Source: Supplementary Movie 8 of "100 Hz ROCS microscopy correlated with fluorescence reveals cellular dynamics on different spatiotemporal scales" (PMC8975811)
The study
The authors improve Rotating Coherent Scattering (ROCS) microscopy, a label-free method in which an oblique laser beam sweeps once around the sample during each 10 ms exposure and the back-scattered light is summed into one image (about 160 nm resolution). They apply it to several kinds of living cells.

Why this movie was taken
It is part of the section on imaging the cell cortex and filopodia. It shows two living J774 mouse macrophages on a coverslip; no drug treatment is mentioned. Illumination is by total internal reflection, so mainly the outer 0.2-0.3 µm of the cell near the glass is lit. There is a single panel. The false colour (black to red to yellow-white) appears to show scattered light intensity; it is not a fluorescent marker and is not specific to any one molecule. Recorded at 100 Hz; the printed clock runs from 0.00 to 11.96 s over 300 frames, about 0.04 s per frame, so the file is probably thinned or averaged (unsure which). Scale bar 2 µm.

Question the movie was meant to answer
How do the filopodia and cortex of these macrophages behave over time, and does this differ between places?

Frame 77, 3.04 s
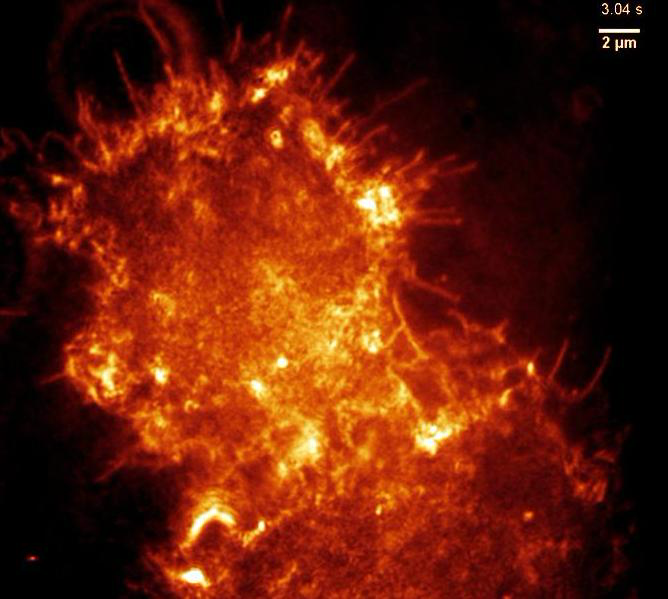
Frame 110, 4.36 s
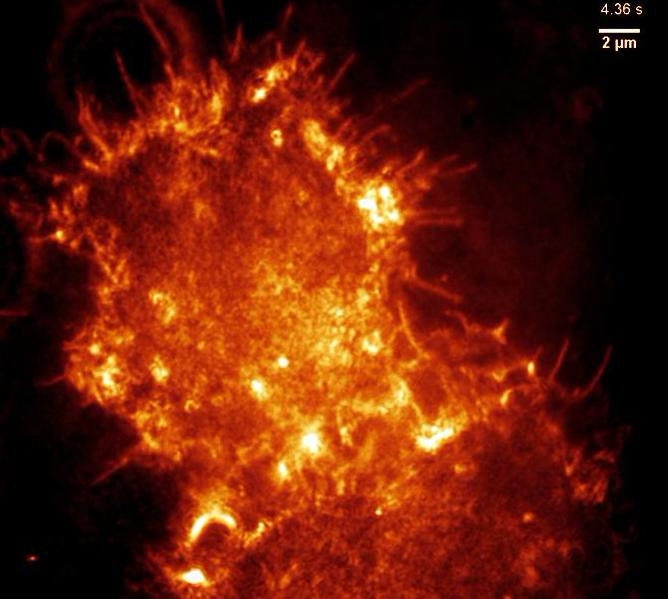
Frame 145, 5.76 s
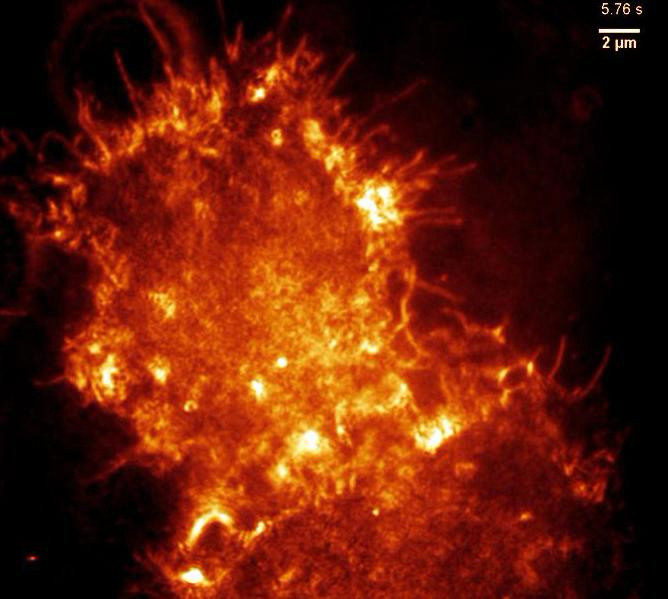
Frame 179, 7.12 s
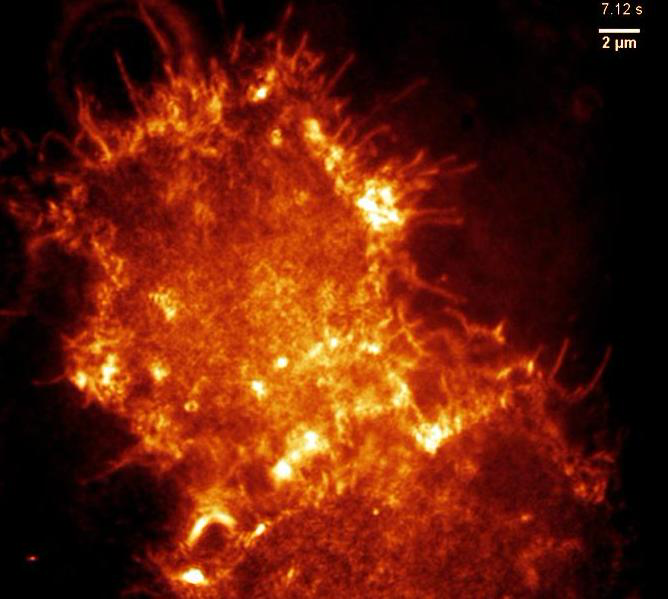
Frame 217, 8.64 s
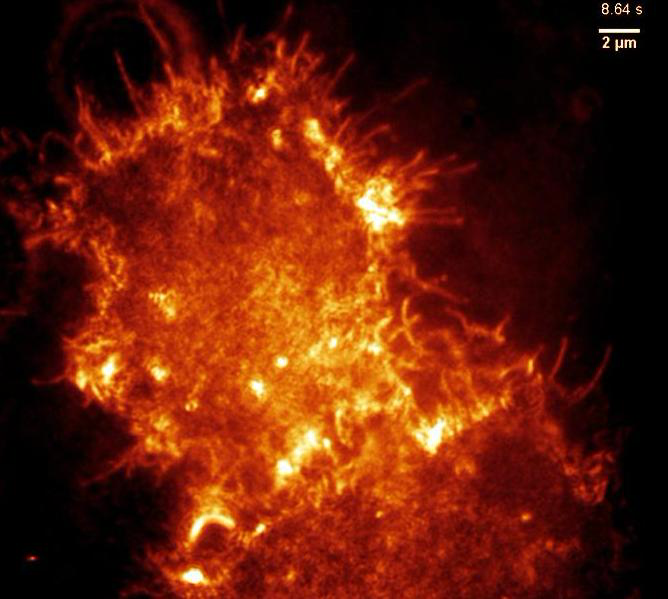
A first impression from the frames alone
A fast-swinging process becomes much quieter and keeps a curved shape, as if caught at its outer end. Seen: a segment about 2 µm long appears near 2.3 s, swings within a few frames, and repeatedly loses and regains its outer end until about 7 s. From about frame 231-250 it is a curved strand about 3 µm long with much smaller swings. Its outer part runs toward the bases of straight filopodia above it. Established: assembly cannot move microns in fractions of a second, so an existing shaft must be moving in and out of the lit layer. Inference: a change from free fluctuation to loose capture at the free end, by membrane, a neighbouring filopodium or glass, would explain both the smaller swing and the held curve. Such a capture is seldom seen directly without a label. A change in shaft stiffness or a drop in motor activity could look similar.

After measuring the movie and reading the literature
Swinging cell finger stays visible but is not caught
In one movie, a thin finger on a macrophage flickers in and out of view, then stays mostly visible and is quiet for about one second, but its outer end goes on swinging by up to about a micrometre, so it was not held for good.

The claim that matters comes with its limits first: this is one process in one movie, depth was not measured, the file runs at 25 frames/s, and no contact at the outer end can be resolved. Cause and mechanism are therefore untested.

Macrophage filopodia that are not stuck to the glass wave about. One such process stands beside the gap between two cells. The first reader proposed that it swings until about 9 s and is then caught at its outer end.

The swinging is real. The strand becomes long at about frame 57 and repeatedly loses its outer part, wholly so in frames 176-217. Later it is traced to its outer part in 84-96% of frames. No splice or drift explains this, a static neighbour moves only 9-19 nm, and the tracker recovers implanted sway to within 3 nm.

The lasting quiet is not supported. For frames 232-255, about one second, mid-shaft motion fell from 209 to 108 nm and outer-end motion from 242 to 112 nm. Both then rose again, to 173 and 265 nm, beyond the bootstrap interval. The end left the lit layer at frames 259-262 and swept 1.0 µm. The bow changed sign. Over frames 232-300 together, no lasting change is detectable in 7 of 8 rows; only the row beside the base is quieter.

Some results go against a simple reading. The mid-shaft is quiet again in the last 23 frames (93-124 nm), its frame-to-frame motion stays somewhat lower than before, and early outer-end values come from the 34-61% of frames in which it was seen. So a small change in the shaft, or a one-second hold and release, remains possible.

The best reading is a strand held at its base and free outside, lying nearer the glass late on. That last step is inferred from visibility alone.

In Movie 9, 1 of 4 filopodia measured does become about three-fold quieter within 4 s and stays so, along its whole outer part; the other three do not. Its cause is unknown too.

The paper describes static adherent and dynamic dorsal filopodia and tip motion over resting bases, with an unmarked hot spot near this place in Fig. 3c. Fig. 5 reports quieting only for fibroblast nanotubes, and Fig. S9 follows no filopodium. The nearest earlier paper already showed a J774 filopodium swinging 7° in 64 ms, and attachment and release of filopodium tips are known from pulling experiments. What is left as new is a time course of one contour; the lasting-capture claim should be dropped.

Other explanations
1. Lasting capture of the outer end (first reader), about 5%. For: outer SD 242 to 112 nm for 24 frames beside a neighbour's base. Against: rebound ratio 1.38-5.05 at y=270, a dropout, a 1.0 µm sweep, changing bow.
2. Brief hold of about 1 s, then release, about 15%. For: mid-shaft and outer SD fall and rebound beyond the bootstrap interval. Against: 1 event, window taken from the reader's claim and trimmed after seeing the data, no contact resolved, y=282 not clearly quieter (0.43-1.08).
3. Stiffening or drop in drive of the shaft, about 5%. For: lower mid-shaft jitter, quiet mid-shaft at the end; 1 of 4 filopodia in Movie 9 quiets along its length. Against: outer SD undiminished.
4. A different process early and late, about 4%. Lower part is continuous from about frame 120; the outer part is unseen in frames 176-217, so its identity there is inferred.
5. Drift, repeated frames or display change, about 1%.

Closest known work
Nearest: PMC4964612 (opened), TIR-ROCS of a J774 filopodium bending 7° in 64 ms. Same cells, method and swing; differs in not following activity or dropout over seconds.
PMC8975811 (source, opened): same movie; tip swinging with quiet bases, nanotubes becoming quieter over 10 min; no filopodium followed through time.
PMC8960877 (opened): filopodia sweep, rotate and buckle by twist; cites macrophage sweeping at 1.2 rad/s. Much slower imaging.
PMC6689027 (opened): filopodium tips hold and detach from beads under load; shows tip attachment and release are known, but not free sideways motion.
Left as new: only a per-contour time course of 1 process and of 1 quieting filopodium in Movie 9.

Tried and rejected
First peak tracker jumped to the cell edge; first ridge tracer locked onto static structures; both replaced. First Movie 9 tracker gave false motion on a static filopodium; redone. My first draft said motion was larger at the outer end late than early and that the late fall was in the basal part: the first is not significant and the second rests on 1 row, so both were withdrawn. Rejected: lasting capture, drift. Not rejected: brief hold, small change in mid-shaft drive.

